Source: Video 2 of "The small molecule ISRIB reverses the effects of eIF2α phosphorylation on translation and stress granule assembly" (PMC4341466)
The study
The authors use cultured human and mouse-relevant stress pathways to ask how the small molecule ISRIB, an inhibitor of the integrated stress response, acts on translation and on cytoplasmic RNA granules when cells are stressed.

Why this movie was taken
It follows one class of RNA granule, the P-body (a site of mRNA decay), in living cells after ISRIB is added. Human U2OS cells stably express G3BP-GFP (stress granule marker) and Dcp1-RFP (P-body marker). They were treated with 200 nM thapsigargin, an ER stressor that inhibits the ER calcium pump, for 40 min; 200 nM ISRIB was then added to the well at t = 0 min. Only the Dcp1-RFP channel (red) is shown; the G3BP-GFP channel of the same field is a separate movie. Single panel, epifluorescence microscope, one image every 30 s, 31 frames (about 15 min). No clock or scale bar is printed, and whether the first frame is exactly t = 0 is not stated.

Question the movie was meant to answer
What, if anything, happens to Dcp1-RFP-marked P-bodies in thapsigargin-stressed cells over the minutes after ISRIB is added?

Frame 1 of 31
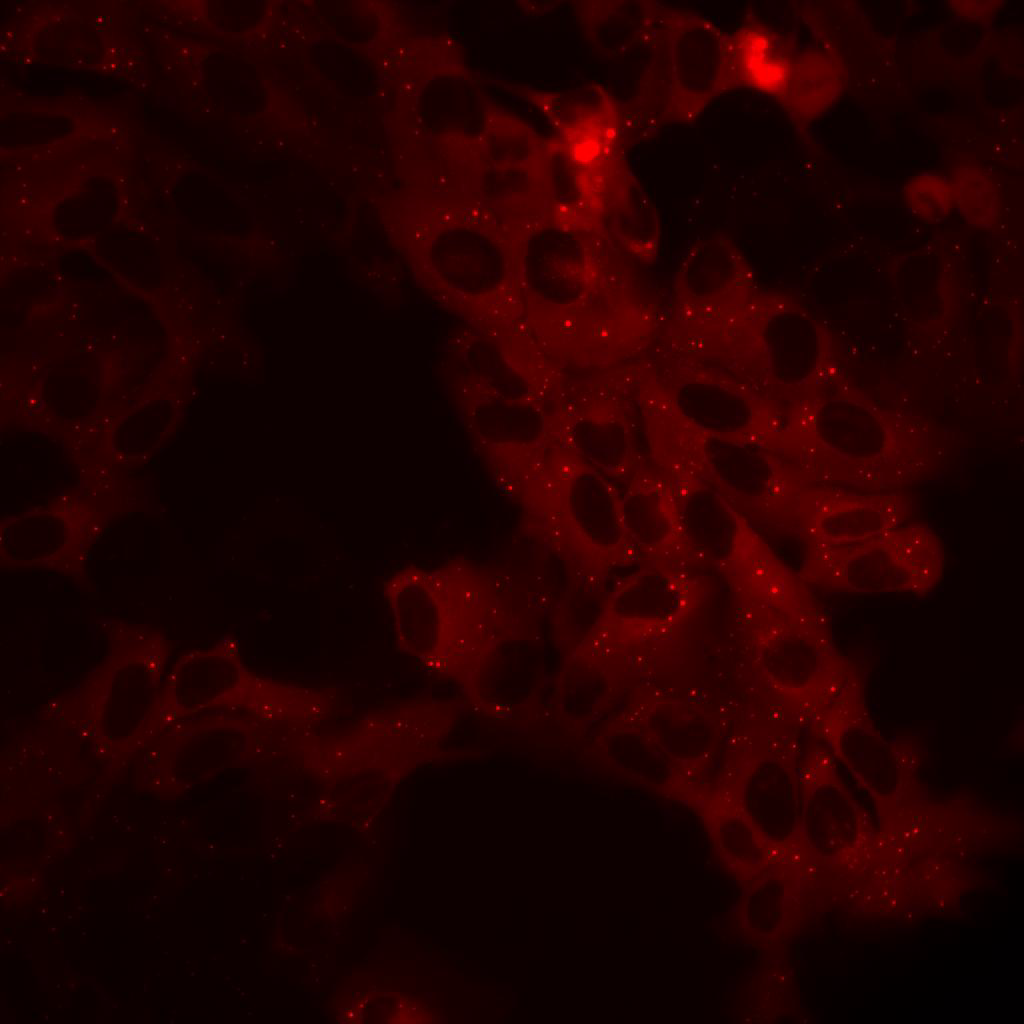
These U2OS cells have had about 40 min of ER stress, and they hold Dcp1-RFP in two pools: a diffuse cytoplasmic one and small, bright P-bodies. Dcp1 activates the decapping enzyme Dcp2. P-bodies are membraneless condensates that gather decapping factors and translationally repressed mRNAs, and they constantly exchange material with the cytosol, so their number and size can follow the supply of untranslated mRNA.

Thapsigargin blocks the ER calcium pump. From other work, the resulting ER stress activates PERK, which phosphorylates eIF2α; phosphorylated eIF2 inhibits its exchange factor eIF2B, and initiation falls. mRNAs leaving polysomes can then feed stress granules, which are not visible in this channel. ISRIB makes eIF2B resistant to that inhibition, so the movie asks whether restoring initiation also dismantles P-bodies.

At this first time point, most cells that express the reporter well carry several to a dozen or more discrete puncta, scattered through the cytoplasm and often beside the nucleus, while nuclei largely exclude Dcp1. Diffuse signal differs between neighbours, probably through expression level and cell thickness. The few intensely bright, rounded cells are probably unhealthy or overexpressing and are poor guides. Without an unstressed control, this frame cannot show how many P-bodies the stress induced.

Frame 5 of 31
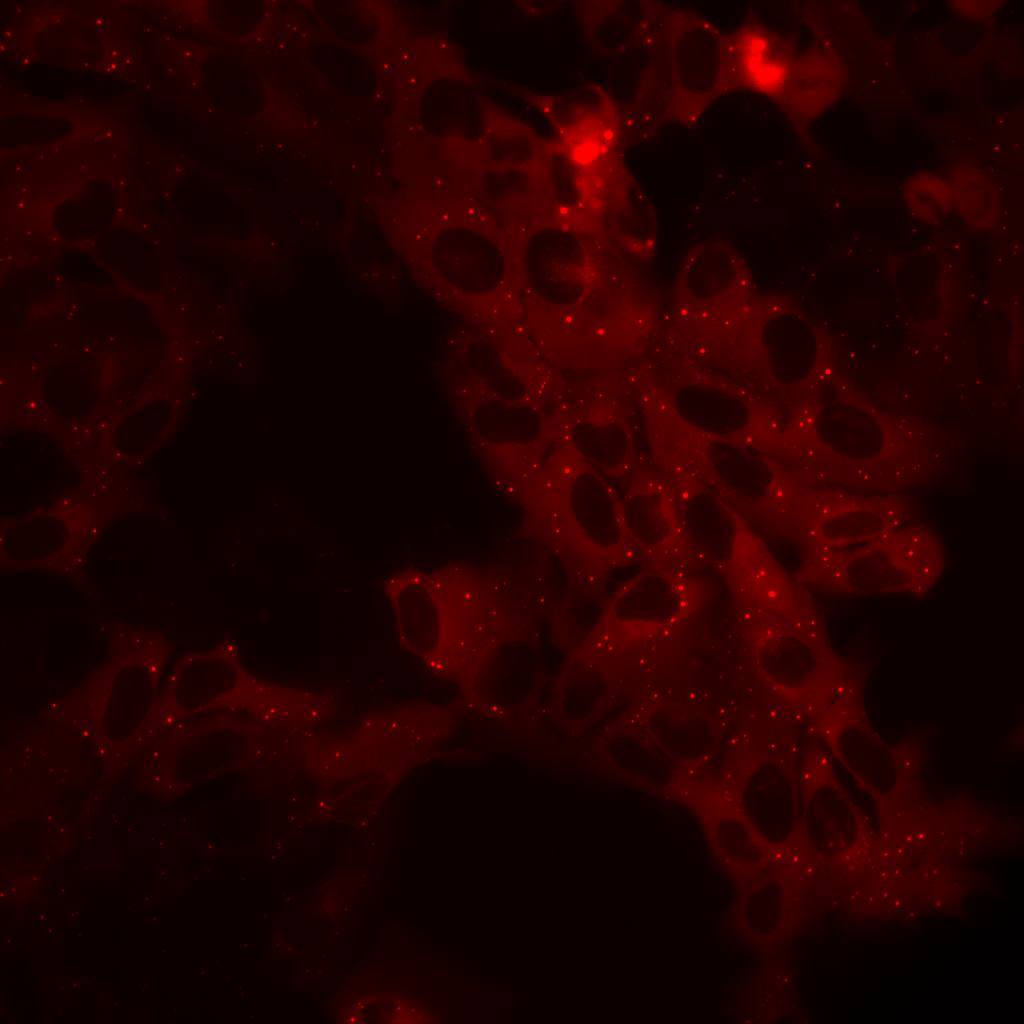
The P-bodies persist through these first two minutes: most cells keep a similar set of Dcp1-RFP puncta, and many can be followed individually, such as the two large ones in the big cell beneath the brightest rounded cell. They shift only slightly relative to the nuclei, which fits small condensates jostling in crowded cytoplasm, with some probably tethered to or carried along the cytoskeleton. One of a bright pair in the elongated central cell becomes fainter as a small satellite appears beside it. The body may have divided, or two overlapping P-bodies may have drifted apart; either way it is not dissolving.

Diffuse cytoplasmic Dcp1 shows no clear rise, as a large release from P-bodies might produce. ISRIB may still be entering cells and restoring eIF2B activity: the companion G3BP-GFP movie of this field still shows abundant stress granules at two minutes. Alternatively, these P-bodies may not depend on continued eIF2 inhibition. Two minutes cannot separate these possibilities.

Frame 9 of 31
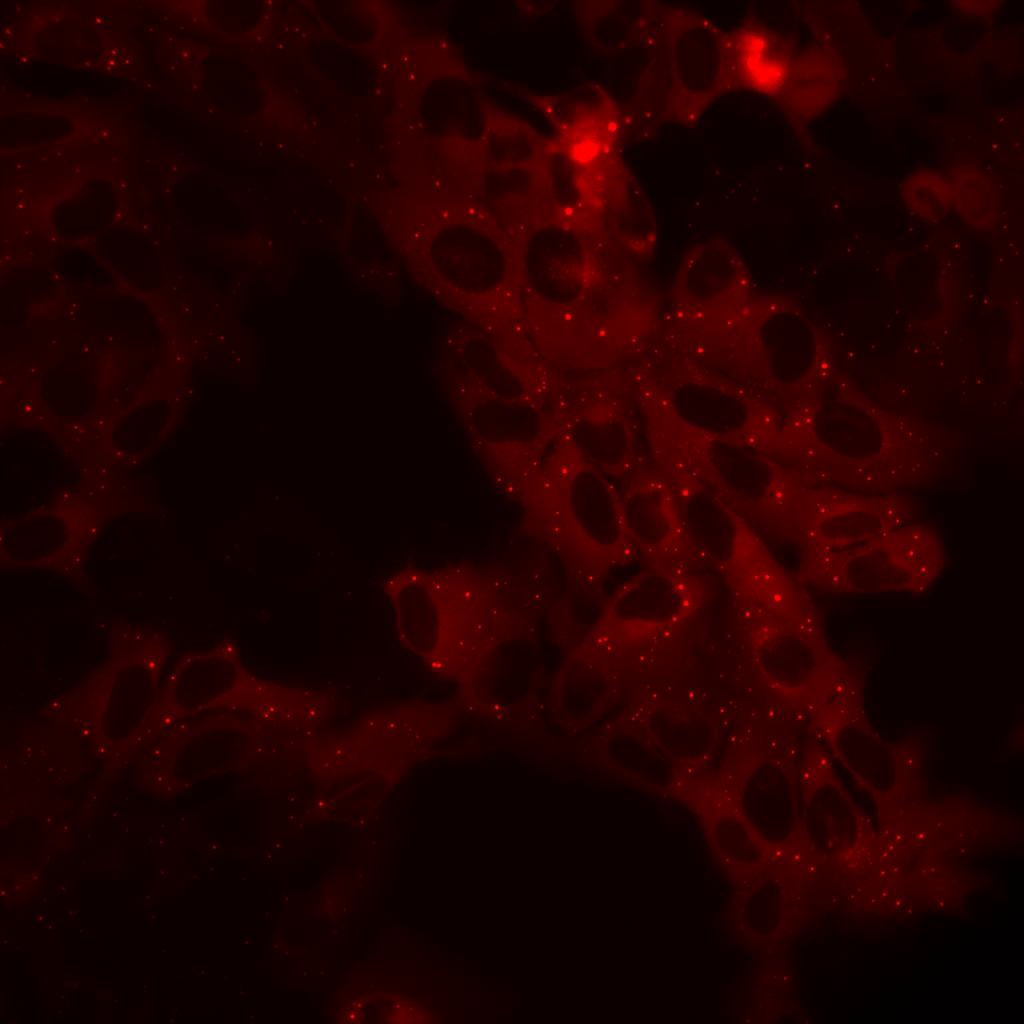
The cells keep their P-bodies through roughly the fourth minute, with no sign of collective dissolution. The two large Dcp1-RFP puncta in the big cell and the short row in its neighbour remain compact. Two pairs are less settled: the bright punctum beside the next nucleus still has a small separate partner that circles close to it, and two equally bright P-bodies at the tip of the small cell bordering the open gap draw together until they nearly touch. Diffuse Dcp1 does not rise. Because these condensates exchange material with the cytosol, overall stability suggests that recruitment and loss of Dcp1 stay roughly balanced.

Persistence at this stage says little about ISRIB, because stress granules in the companion G3BP-GFP movie have not yet visibly cleared either. P-bodies may be held together by decay and repression factors such as DDX6 and 4E-T (in other human cells, losing 4E-T disassembles them; PMC5291280), and by mRNAs silenced through deadenylation or microRNAs. Relieving eIF2B would not necessarily free those transcripts.

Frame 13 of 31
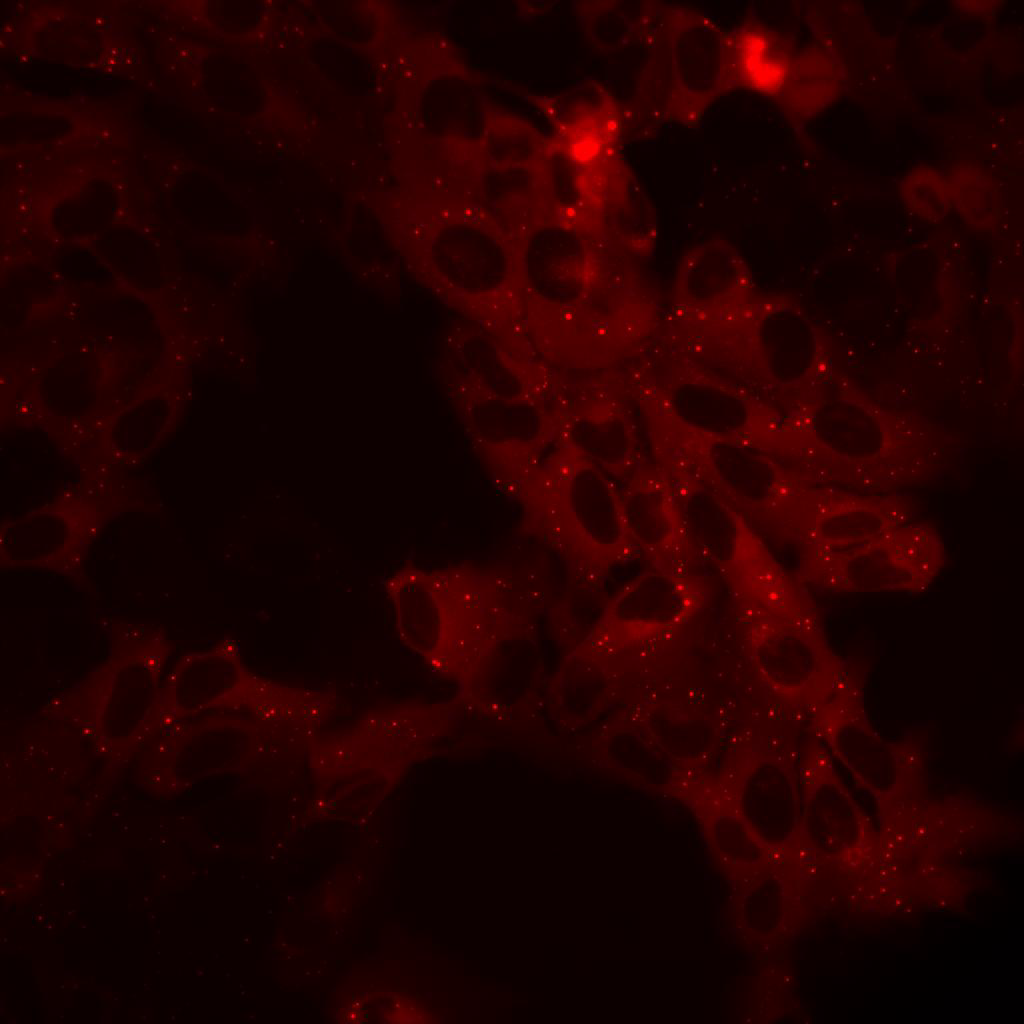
Two P-bodies beside the neighbouring nucleus merge during this interval while the population as a whole persists. The small partner touches the bright Dcp1-RFP punctum by about four and a half minutes, and from about five minutes a single, larger, round body remains. Its total Dcp1 signal matches that of the two before contact, so this is probably fusion, as expected of liquid-like condensates, rather than loss of the smaller one. P-bodies in other human cells fuse and divide (PMC10088059). The two at the tip of the small cell bordering the gap now touch but still look elongated.

The two large P-bodies in the big cell stay compact and diffuse Dcp1 does not rise, so there is still no rapid, wholesale disassembly. In the companion G3BP-GFP movie, stress granules are only starting to decline at this six-minute point, so restored initiation may be just taking effect. In other work, cycloheximide shrinks P-bodies by trapping mRNAs on stalled polysomes. If ISRIB is restoring initiation, ribosomes should still finish and release their transcripts, leaving some non-translating mRNA to sustain P-bodies.

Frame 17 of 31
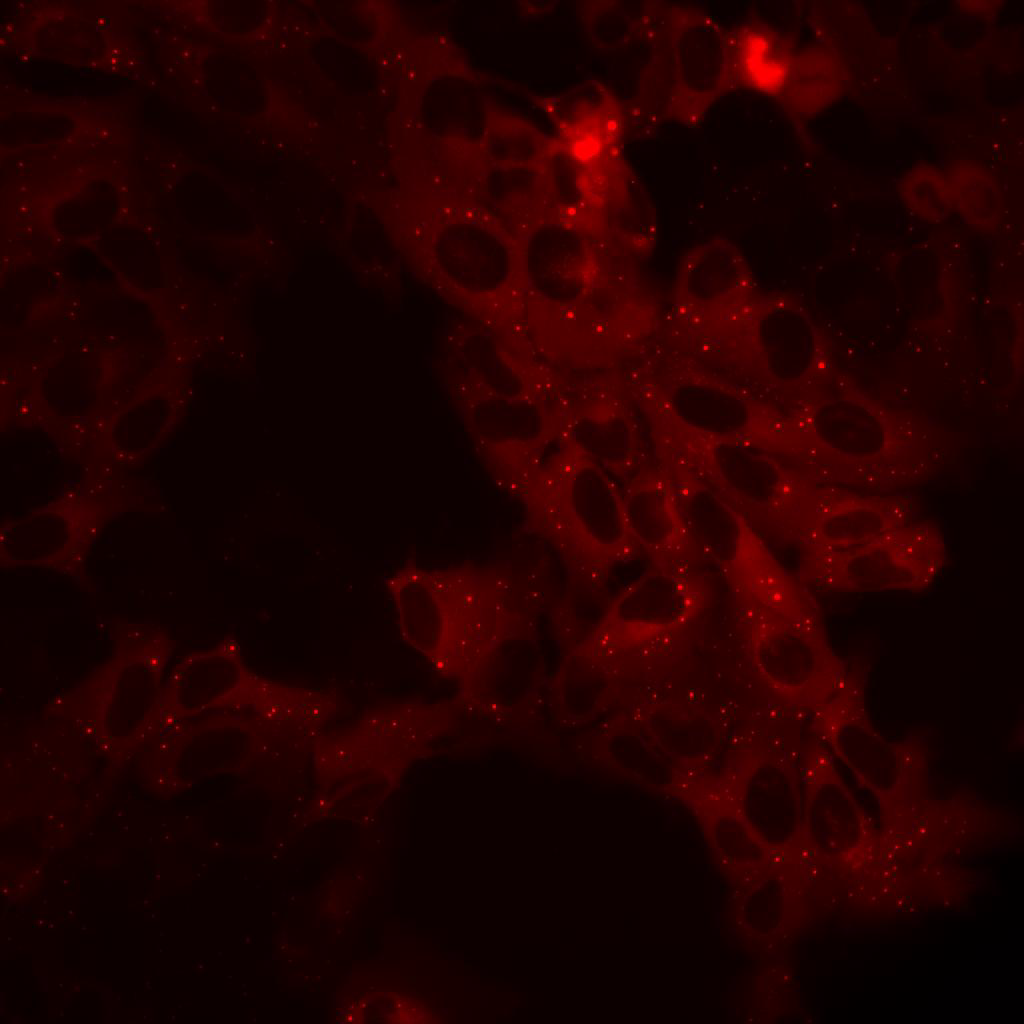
A second pair of P-bodies completes a merger while the others persist through the eighth minute. The two touching Dcp1-RFP bodies at the tip of the small cell bordering the gap round up into one by about seven and a half minutes, with little change in their combined signal, which fits slow relaxation after fusion better than loss. Elsewhere the perinuclear cluster remains compact and the thin, spread cell at the group's edge still holds many scattered puncta.

Stress granules behave differently in the companion G3BP-GFP movie: in the cell flanking the big cell, about 20 granules have fallen to about 12, yet P-bodies in that same cell remain. The two granule types are therefore already diverging.

Dcp1 is generally reported to exchange between P-bodies and cytosol within seconds to tens of seconds, though this was not measured here. If that holds, these bodies have renewed much of their Dcp1 since ISRIB was added, so their binding sites must be persisting. Nor do they swell collectively as stress granules begin to release their contents; smaller mRNA transfers could go undetected, because Dcp1 does not report RNA directly.

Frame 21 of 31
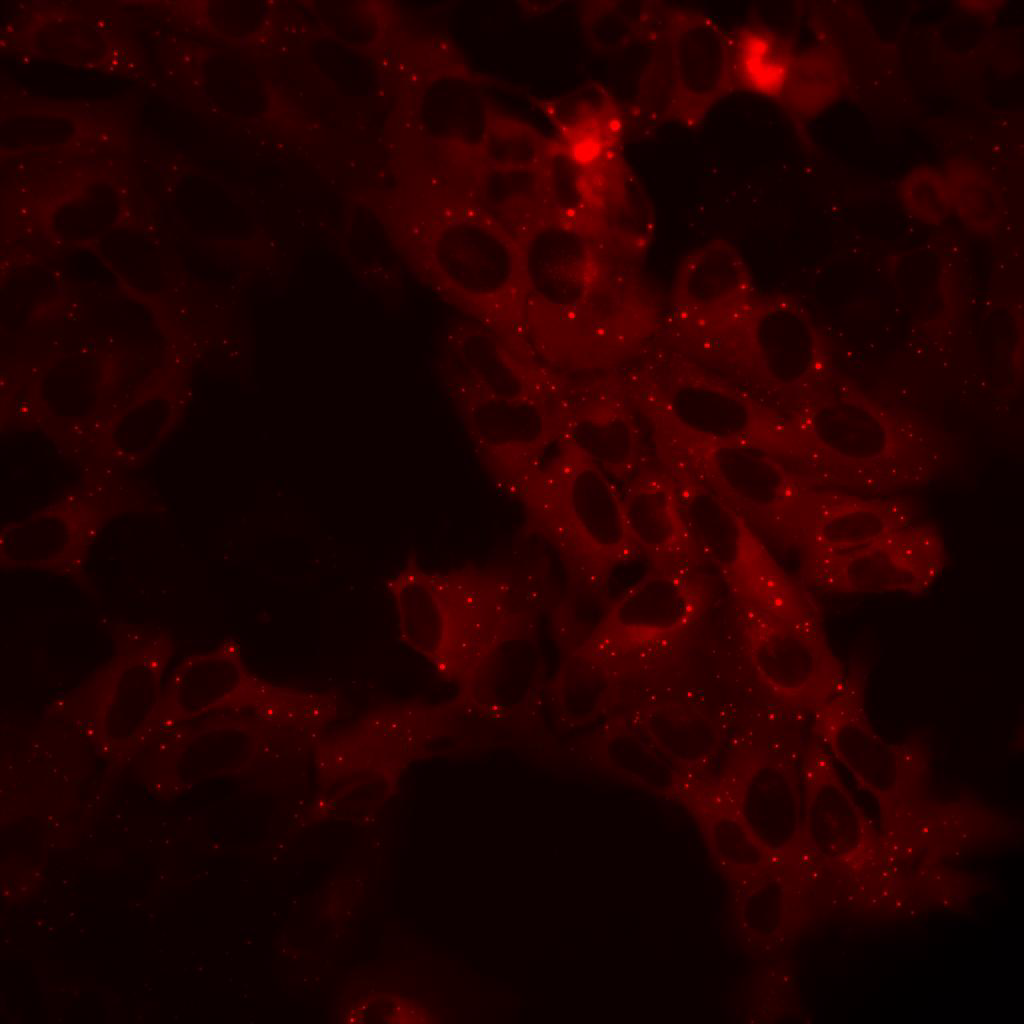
The cells still maintain their P-bodies at about ten minutes, so this interval extends the steady state without showing a delayed decline. The two large Dcp1-RFP puncta in the big cell, the merged one beside its neighbour's nucleus and the small cluster next to the adjacent oval nucleus all remain compact. Weakly expressing cells at the group's edge also keep faint puncta, so persistence is not limited to cells with abundant reporter.

The companion G3BP-GFP movie makes an inactive drug less likely. Stress granules are now clearly dispersing across many cells of this field, and the cell flanking the big cell has lost most of its granules while keeping its P-bodies. In other work, P-bodies form in unstressed cells and do not require eIF2α phosphorylation, whereas stress granules triggered by ER stress or arsenite depend on it. ISRIB acts downstream of that phosphorylation, so the decapping and repression complexes that hold P-bodies together probably remain largely intact as eIF2B recovers. Without a vehicle control, spontaneous stress granule clearance is not excluded.

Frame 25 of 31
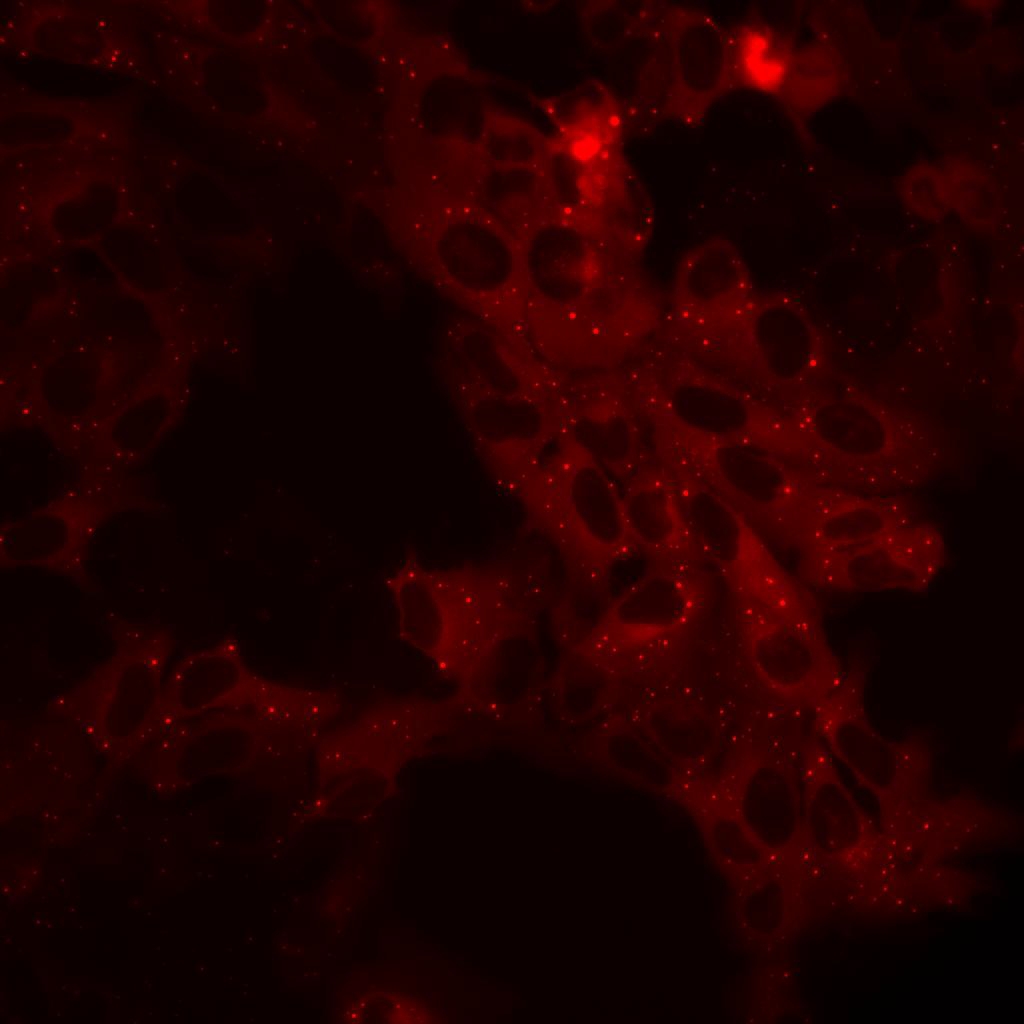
The cells still keep their P-bodies at about twelve minutes, with no delayed loss of Dcp1-RFP puncta and no broad rise in the diffuse pool. The two large P-bodies in the big cell have come closer, from about 33 to 28 pixels apart over these two minutes, but remain separate. In the elongated cell a satellite closes on the upper of the bright pair, and at that cell's far margin two of three small puncta come into contact. Such approaches create the chance for fusion, although contact alone does not show it.

ISRIB does not remove the original stress: thapsigargin should still be blocking the calcium pump, and from other work PERK can keep eIF2α phosphorylated while ISRIB restores translation (PMC3667625). In the companion G3BP-GFP movie the cell flanking the big cell has now lost nearly all its stress granules, and its P-bodies remain. The cells are therefore probably regaining initiation with ER stress still present, while P-bodies continue on their own supply of repressed or decaying mRNAs. Dcp1 localization cannot show whether decapping activity has changed inside them.

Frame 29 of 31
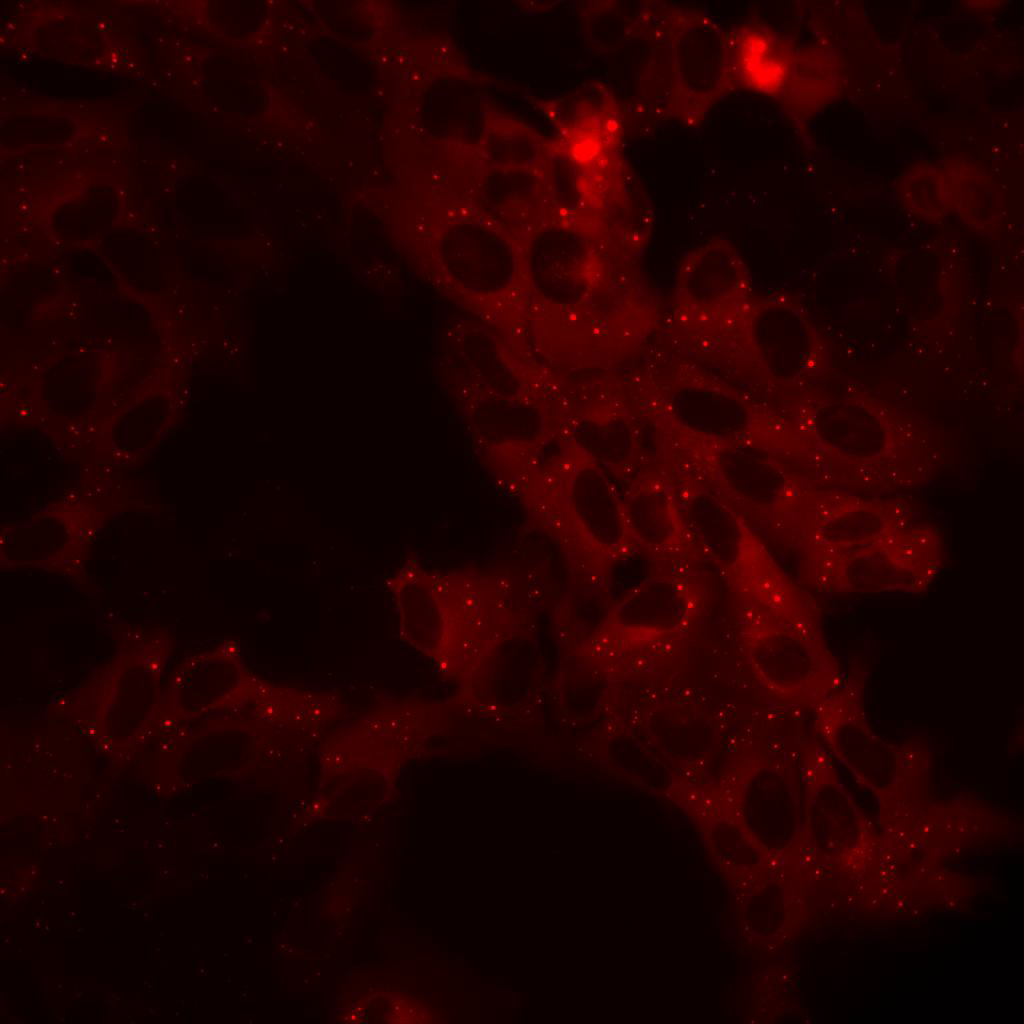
A few neighbouring P-bodies appear to merge, but the population persists at about fourteen minutes. At the far margin of the elongated cell, three small Dcp1-RFP puncta become two after contact, with no clear loss of combined signal, and the satellite of that cell's upper bright P-body is no longer resolved from it. Fusion is probable for the trio and less certain for the satellite, where overlap would look the same. The bright pair in that cell draws closer but stays separate, as do the two large P-bodies in the big cell, and diffuse Dcp1 shows no sustained rise.

One probable reason for persistence is that ISRIB acts on a step many P-body mRNAs cannot use. Restored eIF2B supplies more initiator tRNA to ribosomes, but in other work 4E-T competes with eIF4G for eIF4E, and represses an mRNA it is tethered to even without binding eIF4E (PMC5291280); deadenylated mRNAs also recruit initiation factors poorly. Such transcripts would stay repressed.

These cells therefore show that P-bodies persist while local contacts reshape some of them; turnover of the RNA inside remains possible.

